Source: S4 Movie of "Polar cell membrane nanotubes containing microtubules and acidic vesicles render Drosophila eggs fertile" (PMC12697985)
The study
The authors use fly genetics, live imaging and immunostaining to study the polar cells, two specialised follicle cells at the centre of the border cell cluster, in late egg chambers. They ask how these cells change shape and what they contribute to the micropyle, the eggshell structure through which sperm enter.

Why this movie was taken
It is part of a set testing the role of the actin cytoskeleton in polar cells. The egg chamber, dissected and cultured live, is called stage 12 in the caption. Genotype: upd-Gal4; UAS GFP; UAS Rac1N17, so polar cells express both GFP and a dominant-negative Rac1, which interferes with Rac, a regulator of actin. Green is GFP in polar cells; grey is the transmitted-light view. Single panel, scale bar 20 µm, no printed clock. The caption gives about 2 h in total; the methods state frames every 2 min, which does not fit the 26 frames in the file, so the interval is uncertain.

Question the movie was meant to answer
How do the shape and extent of the GFP-labelled polar cells behave over time when Rac function is reduced in them?

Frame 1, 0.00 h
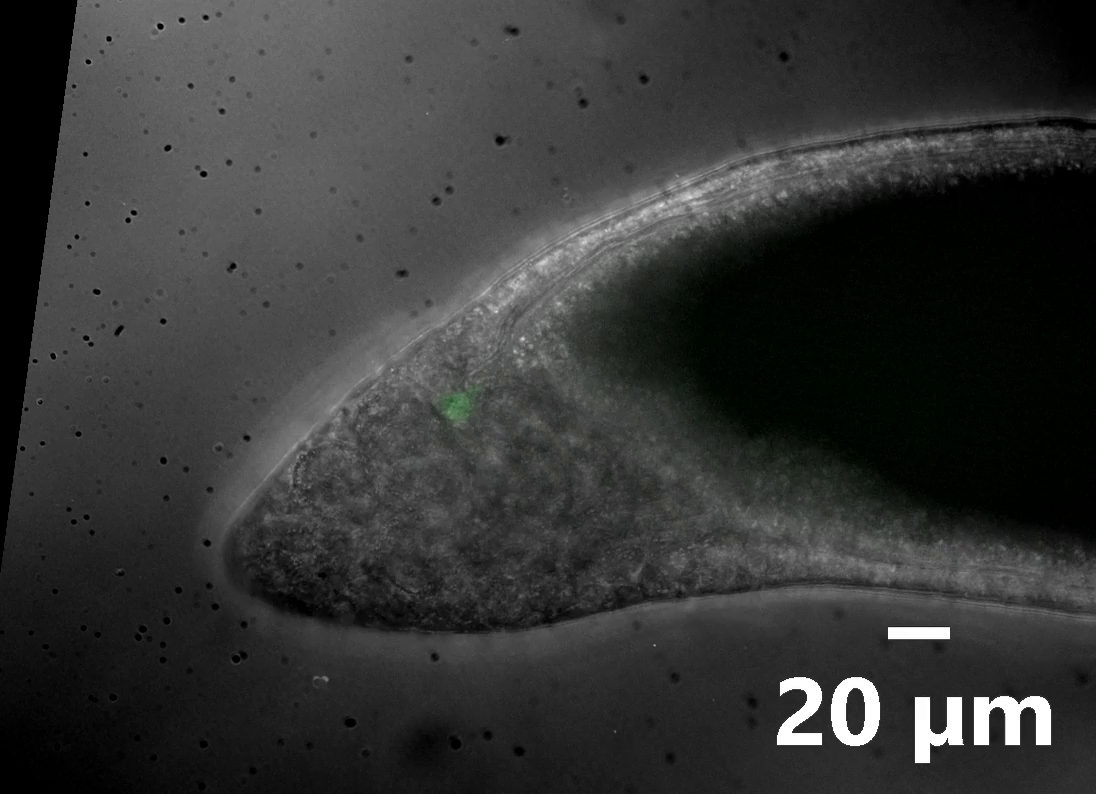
The egg chamber is late in oogenesis: the oocyte, dark with light-blocking yolk, fills one side of the view, while the shrunken nurse cell compartment forms the granular anterior tip, consistent with nurse cells having emptied most of their cytoplasm into the oocyte. Follicle cells wrap the oocyte and secrete the eggshell, and the fine parallel lines along its edge are probably eggshell layers and epithelial borders.

GFP driven by upd-Gal4 marks the polar cells, a compact patch roughly 10 µm across near the anterior face of the oocyte, with a faint extension toward the oocyte side. The two cells cannot be told apart. Their position suggests that border cell migration succeeded, as expected because the surrounding border cells, which do the crawling, should not express the dominant-negative Rac1.

From other work, border cells and centripetally migrating follicle cells build the micropyle, and the sperm channel forms around a polar cell process. Rac normally promotes branched actin assembly, so Rac1N17 asks whether polar cells need it to extend or maintain such a process. For now they look mostly rounded, with no long projection visible, but one frame cannot separate a Rac defect from a stage before elongation, or from a thin process too dim or out of focus.

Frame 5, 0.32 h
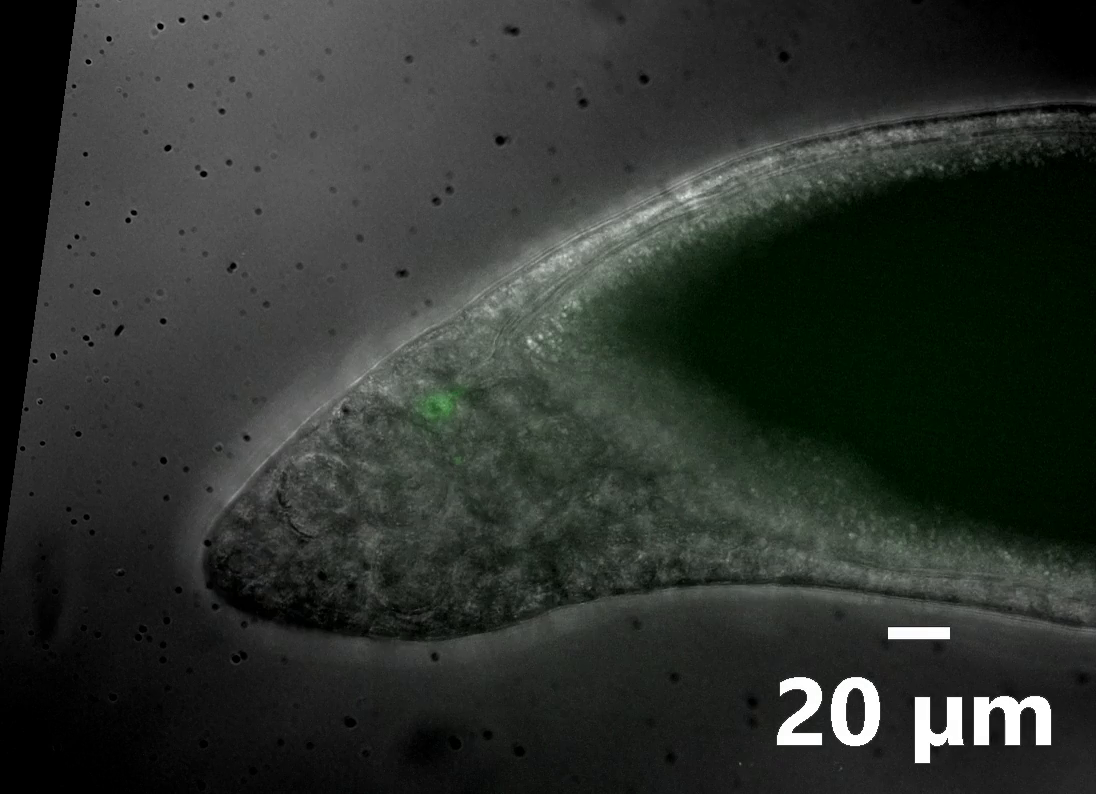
The polar cells stay compact, showing no sustained outgrowth over this interval. Their GFP patch remains about 10 µm across, with a short, faint extension toward the oocyte, only 1–2 µm beyond the rounded body, that never lengthens into a process. This quiet phase need not be a Rac effect: in this study's control movie, polar cells expressing GFP alone are equally rounded over the same 20 minutes. Their GFP dims and recovers, so it gives no evidence of changing expression, and the rise and fall of diffuse signal over the yolk is probably autofluorescence or background.

The patch shifts about 4 µm anteriorly as the nurse cell tip also advances about 6 µm and the chamber's outline reshapes. The polar cells are therefore probably being carried by tissue deformation rather than crawling. A rounded outline clearer near the tip may be a nurse cell nucleus coming into focus.

The fine lines between the flank follicle cells and the oocyte curve inward and run almost to the patch. That fits polar cells lying at the front of the inward-moving follicle cells, as expected after border cell migration, although the visible edge of the yolk lies farther back.

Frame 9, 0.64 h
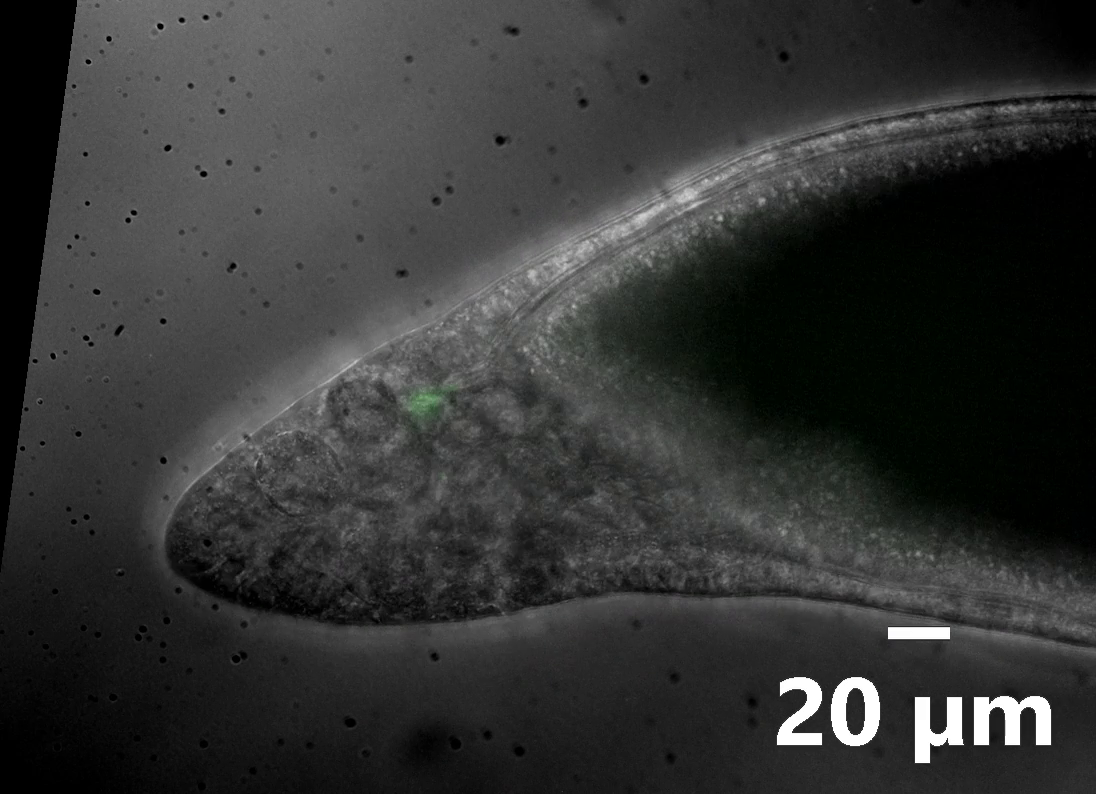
The polar cells begin to send a process toward the oocyte. The GFP patch goes from nearly round to a wedge, and by 0.56–0.64 h a thin finger about 3 µm long stands out beyond the body, where earlier there was only a 1–2 µm point; with its dim edges the whole outline spans about 17–19 µm. GFP-only polar cells in the study's control movie show a finger of about the same length at this time, so reduced Rac has not stopped the process from starting, at least in this chamber. Some of the change could still come from a tilt or focus shift.

The nurse cell compartment is deforming more than the polar cells move: its tip advances about 12 µm, while the patch shifts only about 5 µm the same way. That favours passive carriage, with the polar cells perhaps held back by attachment to neighbours. The large rounded body near the tip stays visible and a second emerges beside the polar cells, so both are probably nurse cell nuclei, retained after dumping.

The fine lines between follicle cells and oocyte still run toward the patch, and the new finger points along them, so it is growing toward the place where the inward-moving follicle cells should meet.

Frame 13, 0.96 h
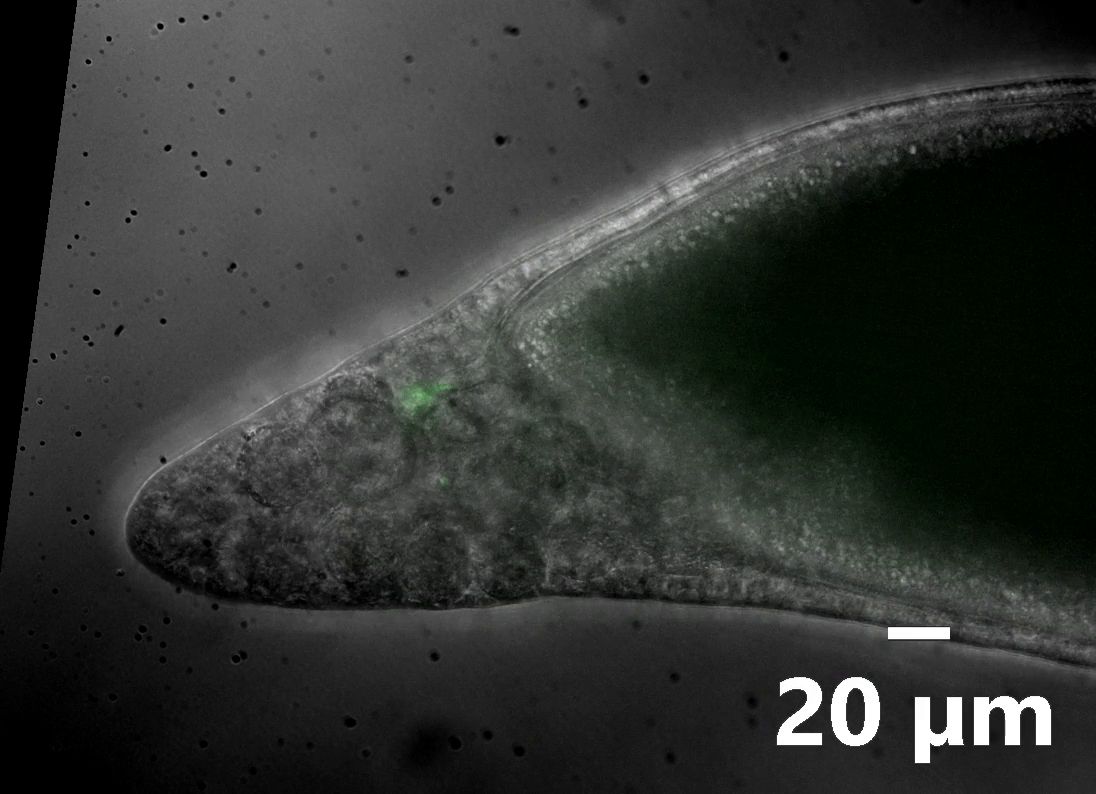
The polar cells now carry a distinct, thin process toward the oocyte. It stands 4–5.5 µm beyond the body, sharpest near 0.72–0.80 h, with its tip about 11 µm from the centre of the patch. It blurs at 0.88 h and is back at 0.96 h, while the patch as a whole also dims, so this is not a cycle of retraction and regrowth. The control polar cells have a process of about 4 µm at 0.96 h, so reduced Rac shows no clear delay here. By the end of the interval a fainter lobe of GFP also appears on the flank of the body, perhaps part of the second polar cell coming into focus.

The nurse cell compartment lengthens and tapers. Its tip advances about 12 µm, the anterior nurse cell nucleus about 5 µm, and the polar cells only about 2 µm. This gradient suggests stretching around relatively anchored polar cells, probably through pressure or contraction in surrounding tissue. Another large rounded body, probably a nurse cell nucleus, becomes clear beside them. A separate faint GFP speck deeper among the nurse cells has no visible connection to the patch, so its origin is uncertain.

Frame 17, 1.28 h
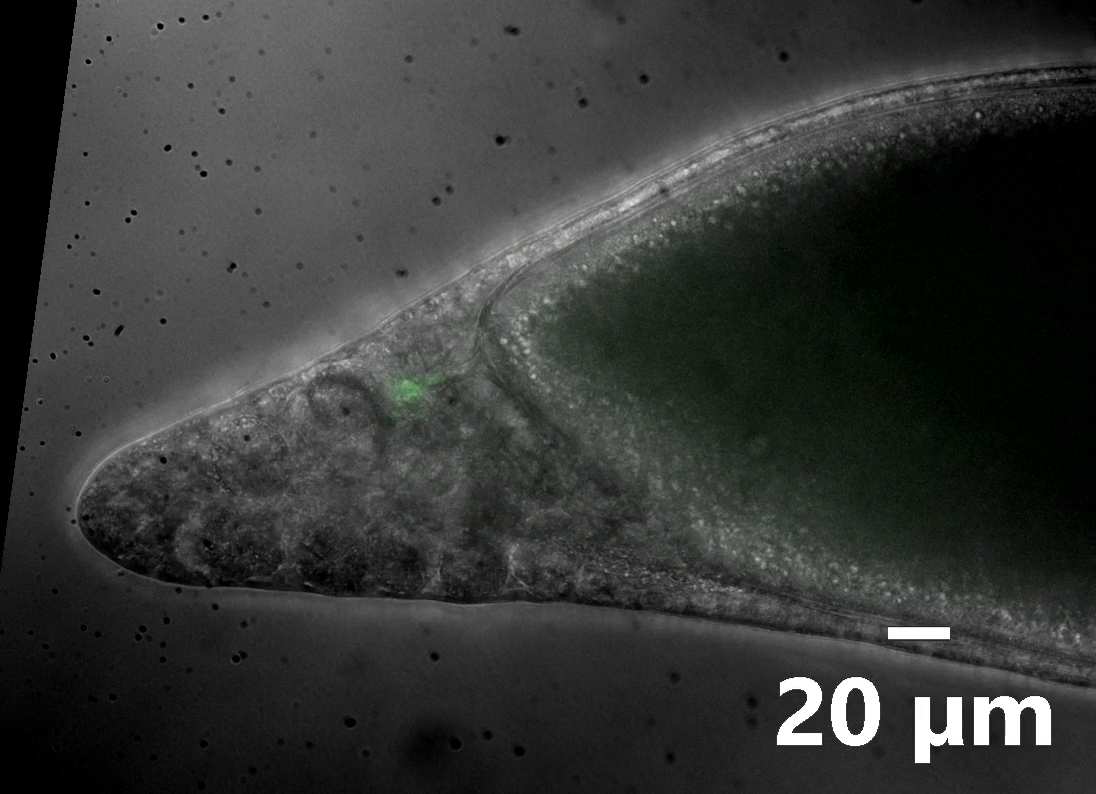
The polar cells hold their process without clear further growth: it stands about 4.5 µm beyond the body, its tip about 11–12 µm from the patch centre. The fainter GFP lobe on the flank of the body persists, so the patch is broad rather than flattened. The control process is only about 1 µm longer at this time, too small a gap to assign to reduced Rac in one chamber.

The surrounding chamber keeps moving steadily. The nurse cell tip advances about 16 µm and the front of the oocyte roughly 6–8 µm, while the polar cells move only about 3.5 µm. The gap between process and oocyte therefore narrows because the oocyte approaches, and not because the polar cells reach toward it. The control chamber advances in much the same way, so this is probably normal oocyte swelling and elongation; in other work, oocytes keep growing and lengthening through stages 10B–12 as their follicle cells flatten [PMC11001887]. Since the oocyte front also outpaces the polar cells, my earlier picture of simple stretching around anchored cells is too simple.

The yolk region begins to let more light through, about three times as much at the same place, while light outside the chamber stays steady. The cause is open: diluted or rearranged yolk, or a thinner light path. The anterior face of the oocyte and its bordering layers sharpen, partly perhaps for the same reason. The GFP speck among the nurse cells fades but is still just detectable.

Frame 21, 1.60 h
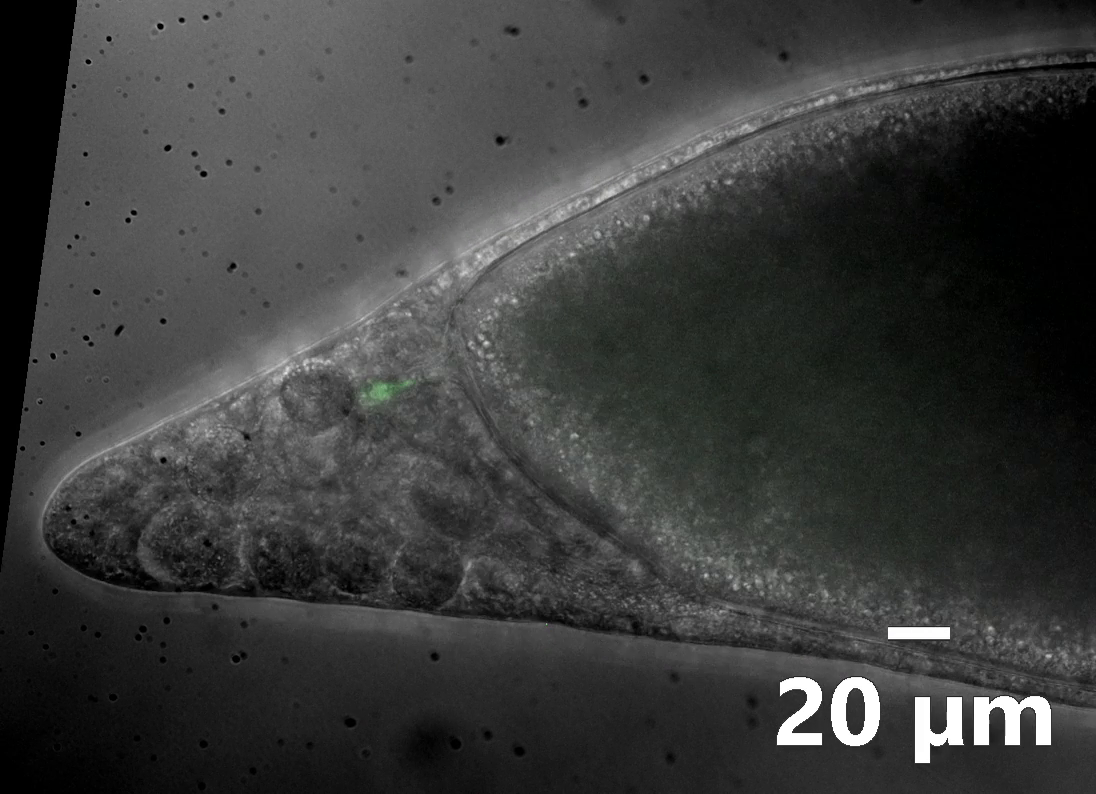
The polar cells keep a slender process, about 5–6.5 µm beyond the body, and now travel with the tissue around them. The GFP patch shifts about 9 µm anteriorly, the neighbouring nurse cell nucleus and the oocyte front roughly 7–10 µm, and the nurse cell tip about 11 µm. This near-uniform motion favours displacement of the whole anterior end, so my earlier idea that the polar cells are anchored does not hold generally.

The patch becomes slimmer and sharper, its width falling from about 15 to 9 µm. Most of this happens between 1.28 and 1.44 h, when the faint side lobe disappears and the visible GFP area halves, so a polar cell moving out of focus explains it better than a cell narrowing. The full span, about 18–20 µm, hardly changes. The control process is slightly longer by now, about 7.5 µm.

A fine GFP-negative line links the process to layers converging from the oocyte front, clearest midway through the interval. It may be a boundary between migrating follicle cells or early eggshell material, and supports the polar cells lying near the future micropyle. A process too thin to show GFP is not excluded.

The yolk region roughly doubles its transmitted light, and more rounded nurse cell nuclei become distinct, probably through focus or continued thinning of the surrounding cytoplasm.

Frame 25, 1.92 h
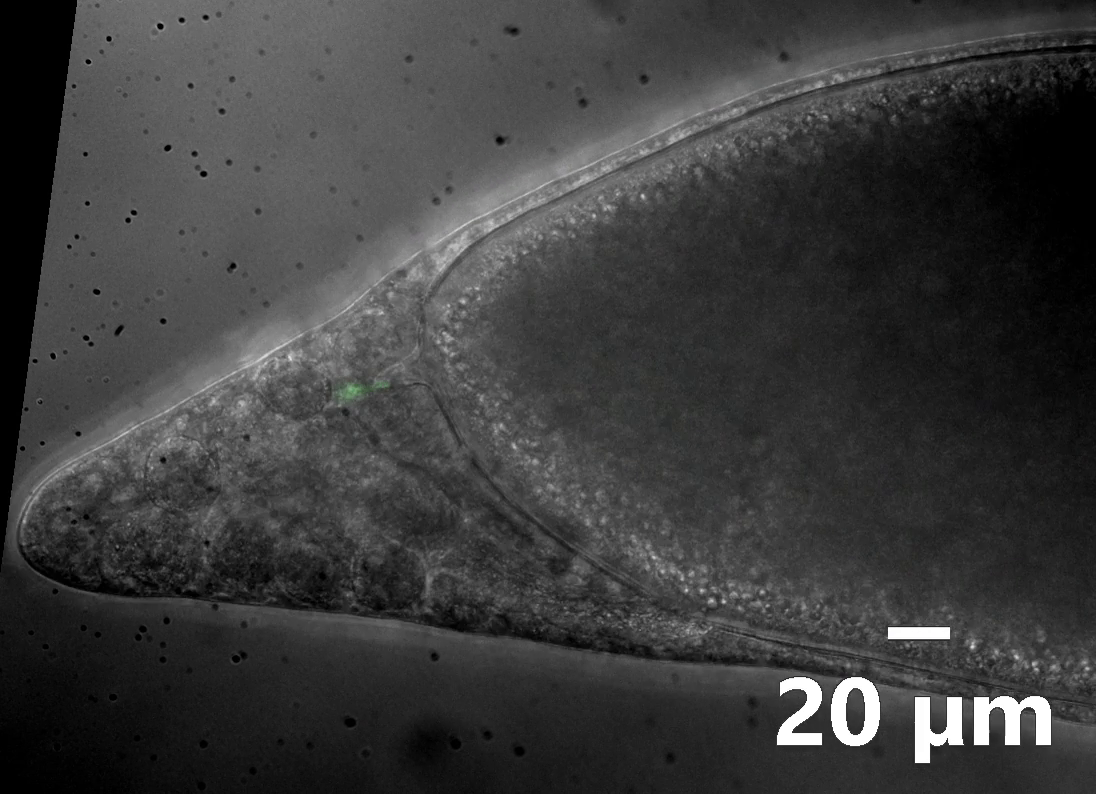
The polar cells now show a slender process about 8 µm long, set off from a narrow body by a thin waist. The body narrows from about 9 to 7 µm across, while the tip stays 12 µm from the body centre and the whole cell spans about 18 µm. The process is therefore being defined mainly by thinning of the cell behind it, not by its tip advancing, although a focus change could add to this. The patch moves about 9 µm anteriorly, much like the oocyte front (about 12 µm) and nurse cell tip (about 9 µm), again favouring passive carriage.

The boundary layers on the two sides of the oocyte's anterior face now bend away from it and converge toward the process, forming a narrow funnel. The GFP-negative line noted earlier becomes one edge of it, sharpening progressively. These layers are probably centripetal follicle cell borders and nascent eggshell, meeting where the micropyle should form. This strengthens the case for correctly placed polar cells, although a focus shift, which also blurs the nurse cell nuclei, may have revealed an existing funnel.

The control process reaches about 10 µm at this stage, and one in polar cells with Rac2 knocked down about 8.5 µm. Reduced Rac1 function therefore does not visibly block the process here; how strongly the dominant-negative acts in these cells is not shown. No finished sperm channel is visible.

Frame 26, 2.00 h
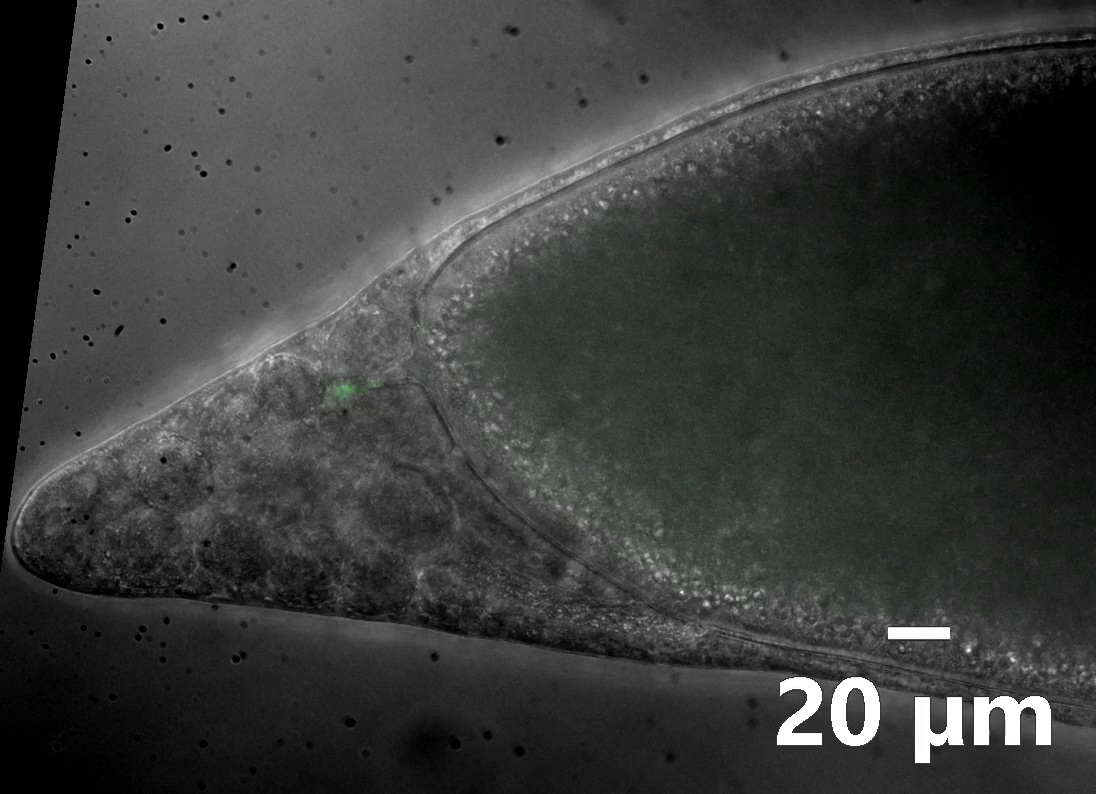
The polar cells keep their process, about 8.5 µm long, and show no measurable elongation in this last step: the GFP patch still spans about 18–19 µm, with a narrow waist between the main body and the process. The patch, nurse cell tip and oocyte front all shift only about 2 µm anteriorly, so passive carriage continues. The control and Rac2-knockdown chambers end with processes of about 10 and 8.5 µm, so this one falls within or close to the range seen when Rac1 is not inhibited.

The boundary line from the oocyte's anterior face now runs about 10–12 µm without a visible gap to the tip of the process. It stays sharp while another nurse cell nucleus comes into view, probably through a focus shift, which suggests a real structure. Because it continues into the dark line bordering the oocyte, a centripetal follicle cell border or nascent eggshell is likelier than an extension of the polar cell. The polar cells therefore probably sit at the forming micropyle despite reduced Rac. Whether they contact the oocyte through a GFP-poor process, and whether a channel will open, remains unresolved.

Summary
Late in oogenesis, follicle cells secrete eggshell around the oocyte while the depleted nurse cells remain at the anterior. From other work, the micropyle channel forms around a polar cell process, and Rac promotes branched actin that could drive such a process.

Here the Rac1N17-expressing polar cells begin as a compact GFP patch with only a 1–2 µm point toward the oocyte (0.00–0.32 h). A thin finger emerges by 0.56–0.64 h (about 3 µm), stands at 4–5.5 µm from 0.72 to 1.28 h, and ends as a slender process of about 8.5 µm behind a thin waist (2.00 h). Including the body, the outline spans about 16 µm at first and 18–19 µm at the end.

The patch moves about 36 µm anteriorly, close to the oocyte front's roughly 30 µm, while the nurse cell tip advances nearly 70 µm. The polar cells are thus probably carried by a chamber that is growing and reshaping. By 2.00 h, boundary layers from the oocyte's anterior face converge on the process, probably at the forming micropyle.

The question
Polar cells with reduced Rac function still form a process, starting near 0.6 h. Measured the same way in the study's other movies, GFP-only polar cells go from no process to about 10 µm, and Rac2-knockdown ones to about 8.5 µm, each in the same number of frames. This chamber therefore resembles normal elongation; the small shortfall against the control cannot be interpreted from one chamber each. By contrast, a chamber in 132 µM nocodazole keeps rounded polar cells for most of its movie and shows only a short point at the end, so a failure would be recognisable. Much of the late gain here reflects the body narrowing behind the tip, since the tip stays 11–12 µm from the body centre from about 0.8 h, whereas in the control it reaches about 14 µm. Tilt, focus, the unknown strength of Rac1N17 and the uncertain frame interval limit the comparison. A thinner, GFP-poor extension is not excluded.

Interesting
First, a GFP-negative line joins the tip of the process to the oocyte's anterior face at 2.00 h. It continues into the boundary of the oocyte, so a centripetal cell border or nascent eggshell is likelier than a thin polar cell extension. I am fairly confident it is a real structure but unsure which; a membrane marker in polar cells with vitelline membrane staining would tell.

Second, the follicle layer along the oocyte flank thins, from roughly 10 to 6 µm between 0.00 and 2.00 h, while the flanks move apart and the yolk region goes from nearly opaque to clearly light-transmitting. Follicle cells are known to flatten as the oocyte grows and lengthens [PMC11001887], which fits, but sliding or a changed focal plane could contribute. The clearing also occurs in the control, so it is not a Rac effect; its cause is unknown. Volumetric imaging with a membrane marker would test the flattening.

Third, the nurse cell compartment lengthens and tapers beyond the polar cells, with large rounded bodies, probably nuclei, inside. The control and Rac2-knockdown chambers do the same, their tips advancing nearly 80 µm, so this is probably normal late development. Surrounding stretch follicle cells, known to invade between and enclose the nurse cells by stage 12 [PMC8228772], may squeeze it. My confidence is high for reshaping, low for cause; myosin imaging and local laser cuts could test contraction.

